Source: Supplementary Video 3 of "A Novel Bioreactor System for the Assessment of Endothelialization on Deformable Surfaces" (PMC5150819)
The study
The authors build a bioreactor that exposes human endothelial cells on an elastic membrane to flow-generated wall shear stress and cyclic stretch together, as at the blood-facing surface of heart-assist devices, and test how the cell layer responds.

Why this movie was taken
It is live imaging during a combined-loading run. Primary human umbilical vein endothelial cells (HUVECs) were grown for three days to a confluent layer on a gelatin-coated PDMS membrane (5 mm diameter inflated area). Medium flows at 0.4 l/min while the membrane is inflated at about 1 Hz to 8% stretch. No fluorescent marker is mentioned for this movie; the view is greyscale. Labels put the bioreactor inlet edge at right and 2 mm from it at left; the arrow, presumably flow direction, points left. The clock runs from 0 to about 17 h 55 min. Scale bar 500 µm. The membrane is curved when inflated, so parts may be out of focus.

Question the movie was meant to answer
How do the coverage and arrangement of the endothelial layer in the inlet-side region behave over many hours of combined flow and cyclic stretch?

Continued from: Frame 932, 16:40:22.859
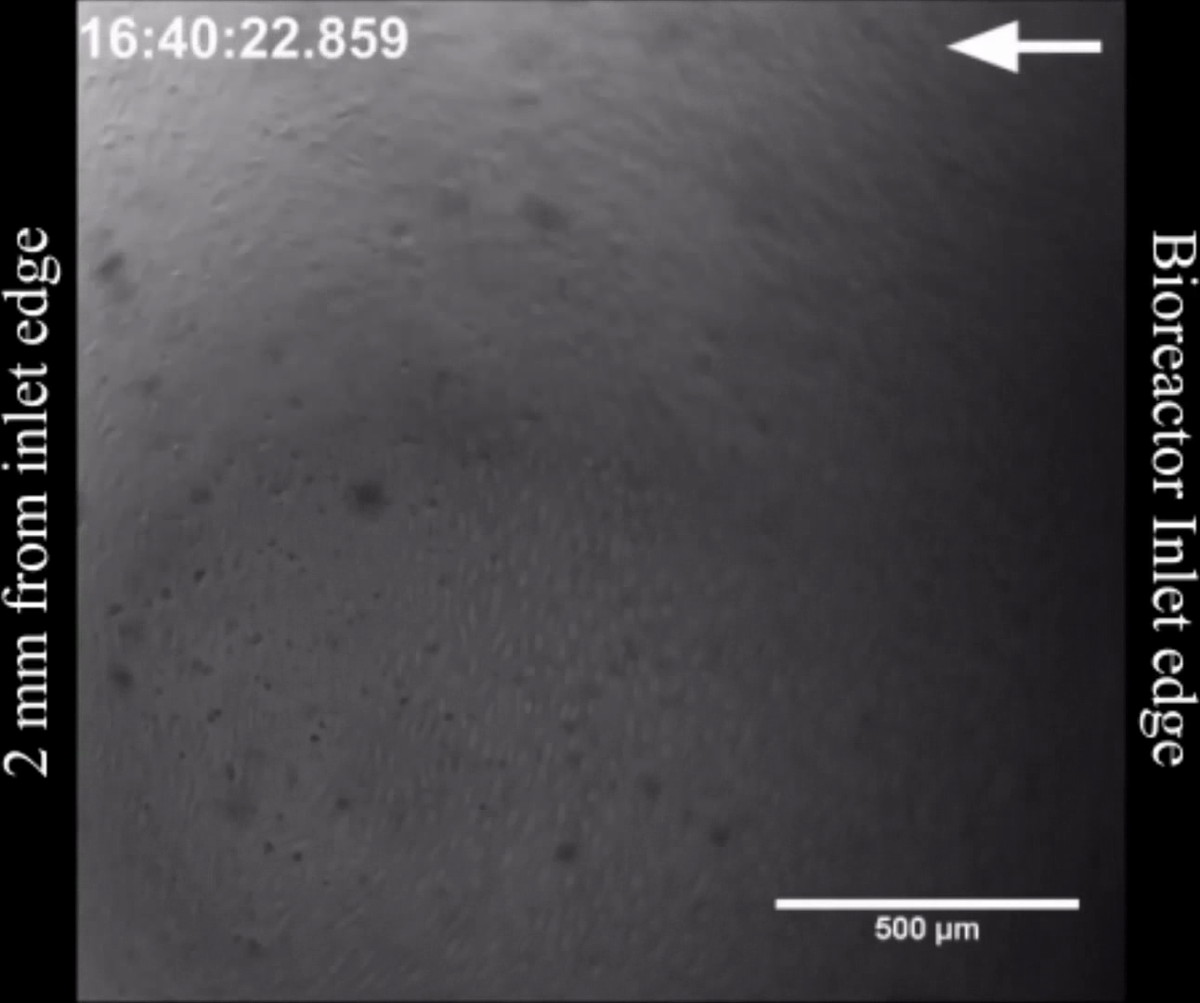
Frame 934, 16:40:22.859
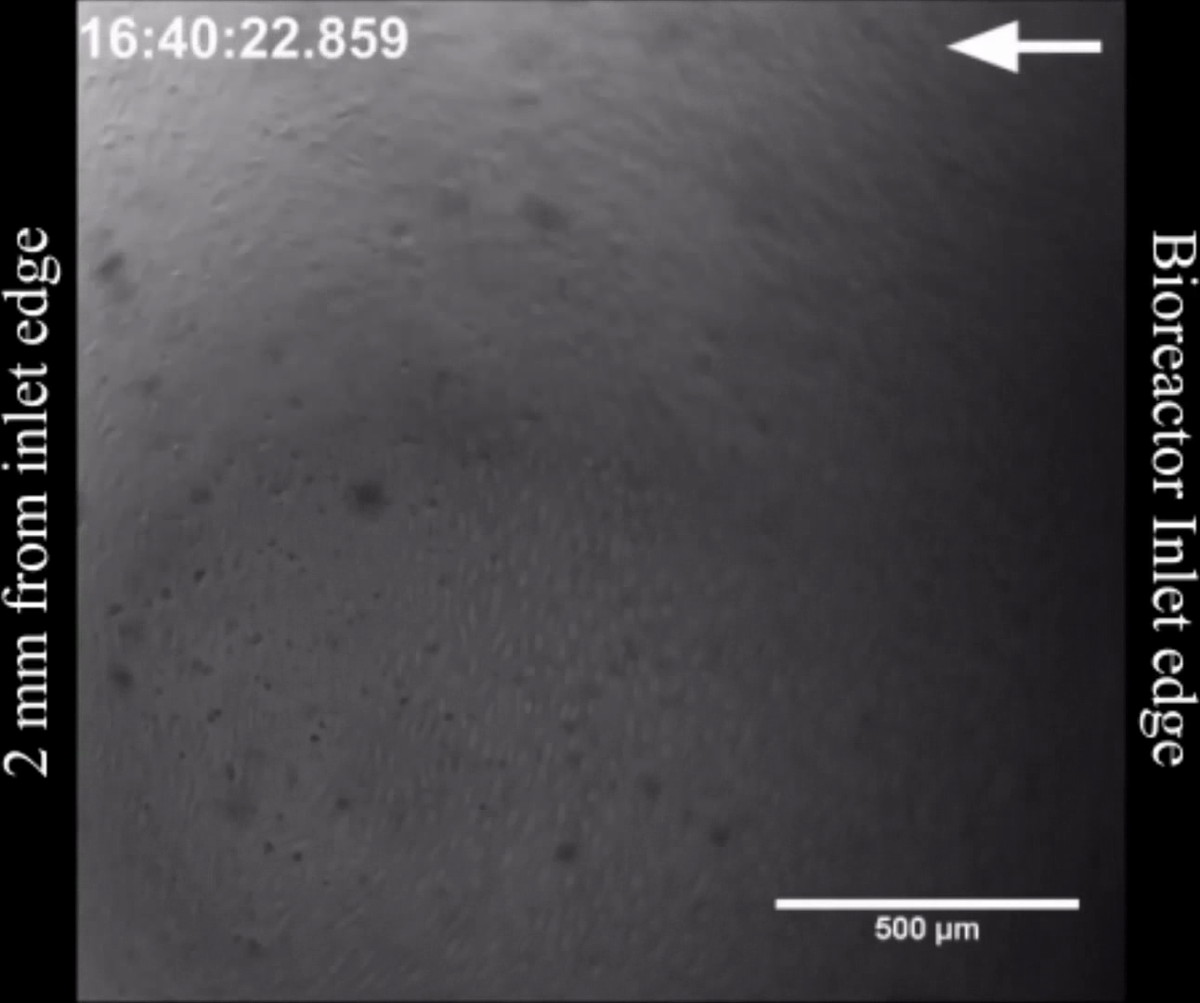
The endothelial layer shows no change, because the clock reads the same to the millisecond and every cell and lodged body sits in the same place. No stretch cycle passes between these views, so the stillness is no test of adhesion and does not mean the membrane has stopped pulsing.

The held view does allow another look at the upper downstream layer after nearly 17 hours of loading. The soft relief there slopes upward toward the inlet, unlike earlier in the run, but the shading that produces it has rotated by a similar amount. The change therefore probably reports lighting and membrane tilt, not cells turning. No bare patch is evident, and the relief runs up to the blurred bodies near the 2 mm end, though cell borders are not resolved. The firm orientation evidence comes from mid-layer, where cells stand nearly crosswise, and from the upper inlet side, where they stay oblique. Local shear, local strain or inherited order could maintain that difference, and a single moment cannot separate them.

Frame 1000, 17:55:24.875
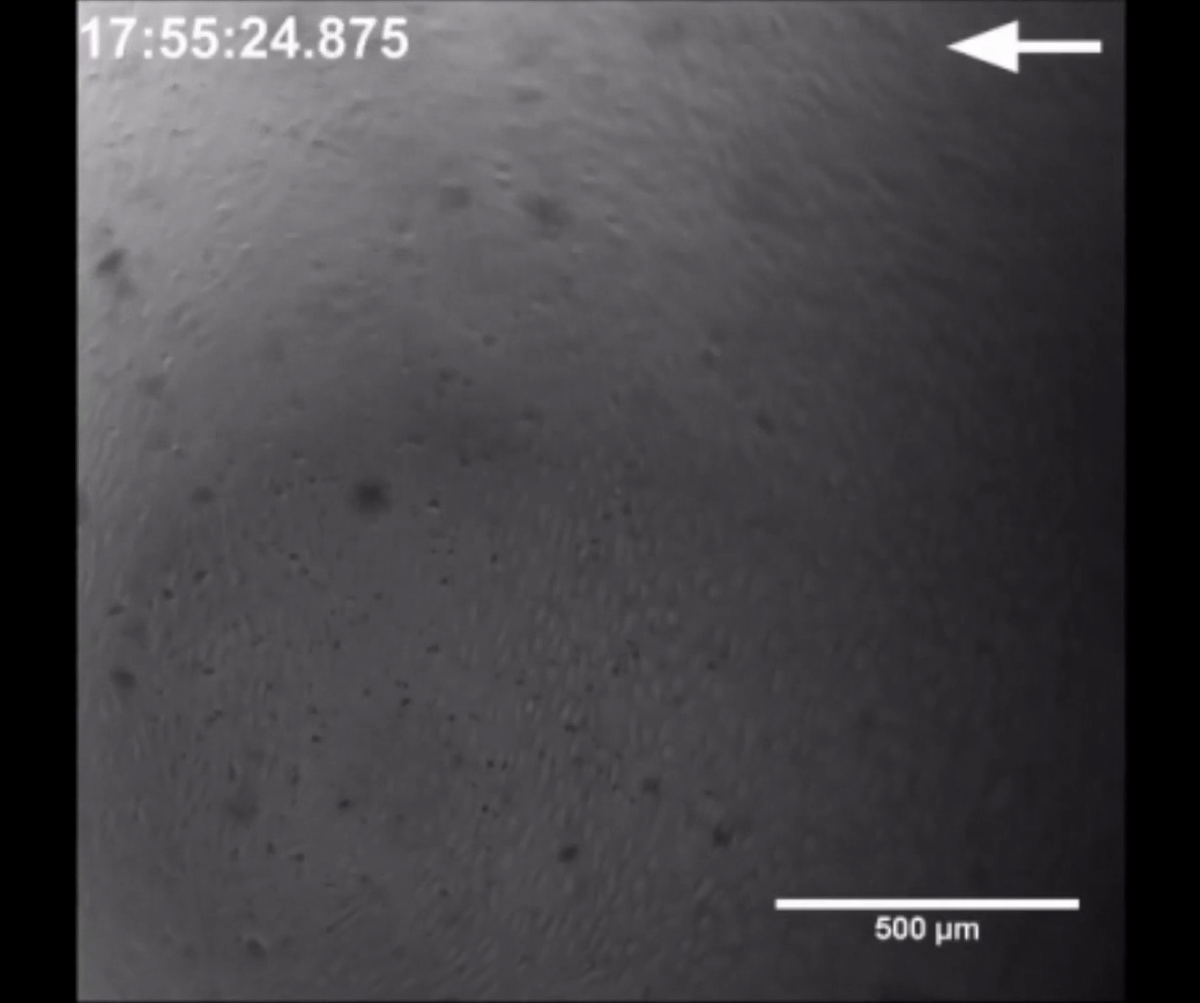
The endothelial layer reaches nearly 18 hours of loading still attached, with no resolvable gap after another 75 minutes and about 4,500 stretch cycles. The membrane is again relaxed, so the comparison is fairly clean: lasting landmarks return to within about 2-10 µm, although 0.3 s earlier the sheet was stretched roughly 20-25 µm toward the inlet. This leaves little room for net drag or collective crawling. Integrin adhesions and junctions are probably being renewed in place, though neither is resolved.

In the upper layer, a small bright feature appeared by 17:30 beside two established bodies and persists. It may be a rounding or dividing cell, or debris; focus may contribute. Many specks look crisper, but focus explains that as well as accumulation does.

The crosswise cells near the 2 mm end sharpened when stretched and faded on recoil. About 70-75% of the elongated ones still lie within 30° of crosswise, and mid-layer ovals stay steep, so the order built in the first hours has lasted; the upper inlet-side slant persists. Coverage has held where cells can be seen, including faint relief across most of the dim inlet flank, but the last few hundred micrometres beside the edge remain unassessed.

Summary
Human umbilical vein endothelial cells line an elastic membrane under flow and pulsing stretch. The sheet moved elastically with its membrane throughout: landmarks shifted by up to about 15-20 µm in the first third of a second and 40-45 µm on the inlet side within half a second at 15:00. Beneath this pulsing, the whole view drifted slowly downstream by roughly 20-25 µm from 2:05 to the last hours, nearly uniformly, as membrane or stage drift would do.

The main response was rotation. Near the 2 mm end, about a third of elongated cells lay within 30° of crosswise to the presumed flow at 0:25, two thirds at 2:05 and three quarters at 3:45. That order then lasted, and cells became more elongated. Mid-layer cells were also crosswise; those toward the upper inlet side stayed oblique.

No resolvable gap opened over 17 h 55 min, roughly 64,000 stretch cycles. Adhesions and junctions were probably maintained, though neither was visible. Dark bodies, probably debris or detached clumps, lodged from about 3:20 to 12:05; many stayed, with no bare patch beside them.

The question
The movie answers largely. Coverage held where cells could be resolved: packed cells appear at 2:05, 7:55, 14:10 and 17:55 without a tear or peeling edge. Faint relief also crosses most of the dim flank. Only the last few hundred micrometres beside the inlet edge cannot be judged, and individual borders are unresolved. In the companion movie at 0.6 l/min, a small bare patch is visible by 0:50 and the layer is patchy by 5:00. Comparable loss in the well-resolved downstream region here would therefore have been visible.

Arrangement changed: downstream and mid-layer cells became crosswise within about four hours. The study labels this field as the region of highest wall shear. Other HUVEC layers aligned across flow at 8 Pa but along it at 1.4 Pa (PMC9165505), so strong shear is a plausible cause. Without single-load or unloaded controls, the movie cannot separate shear from stretch.

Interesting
1. Crosswise rotation occurs mainly between 0:25 and 3:45 without tearing. I am fairly confident of the turn, since specks among the ovals keep their places and show no matching elongation; the cause is open. Flow alone, stretch alone and both, with labelled nuclei and actin, would test it.

2. Differently oriented domains coexist: crosswise downstream, oblique toward the upper inlet side. The study's flow model predicts steep differences in shear across this field. In lymphatic endothelium, cells stand across flow where shear peaks along a gradient (PMC7005002). Map modelled shear and bead-measured strain against orientation. The apparent change of slope in the upper downstream relief is probably not a turn, because the shading rotated with it.

3. Bodies lodge on the sheet; one about 50 µm across moved some 15 µm between 10:25 and 10:50, then stuck. They may be cells shed elsewhere. Accumulation is fairly certain, identity is not. Live nuclear and caspase reporters, plus filtered medium, would distinguish dying layer cells from lodged cells or debris.

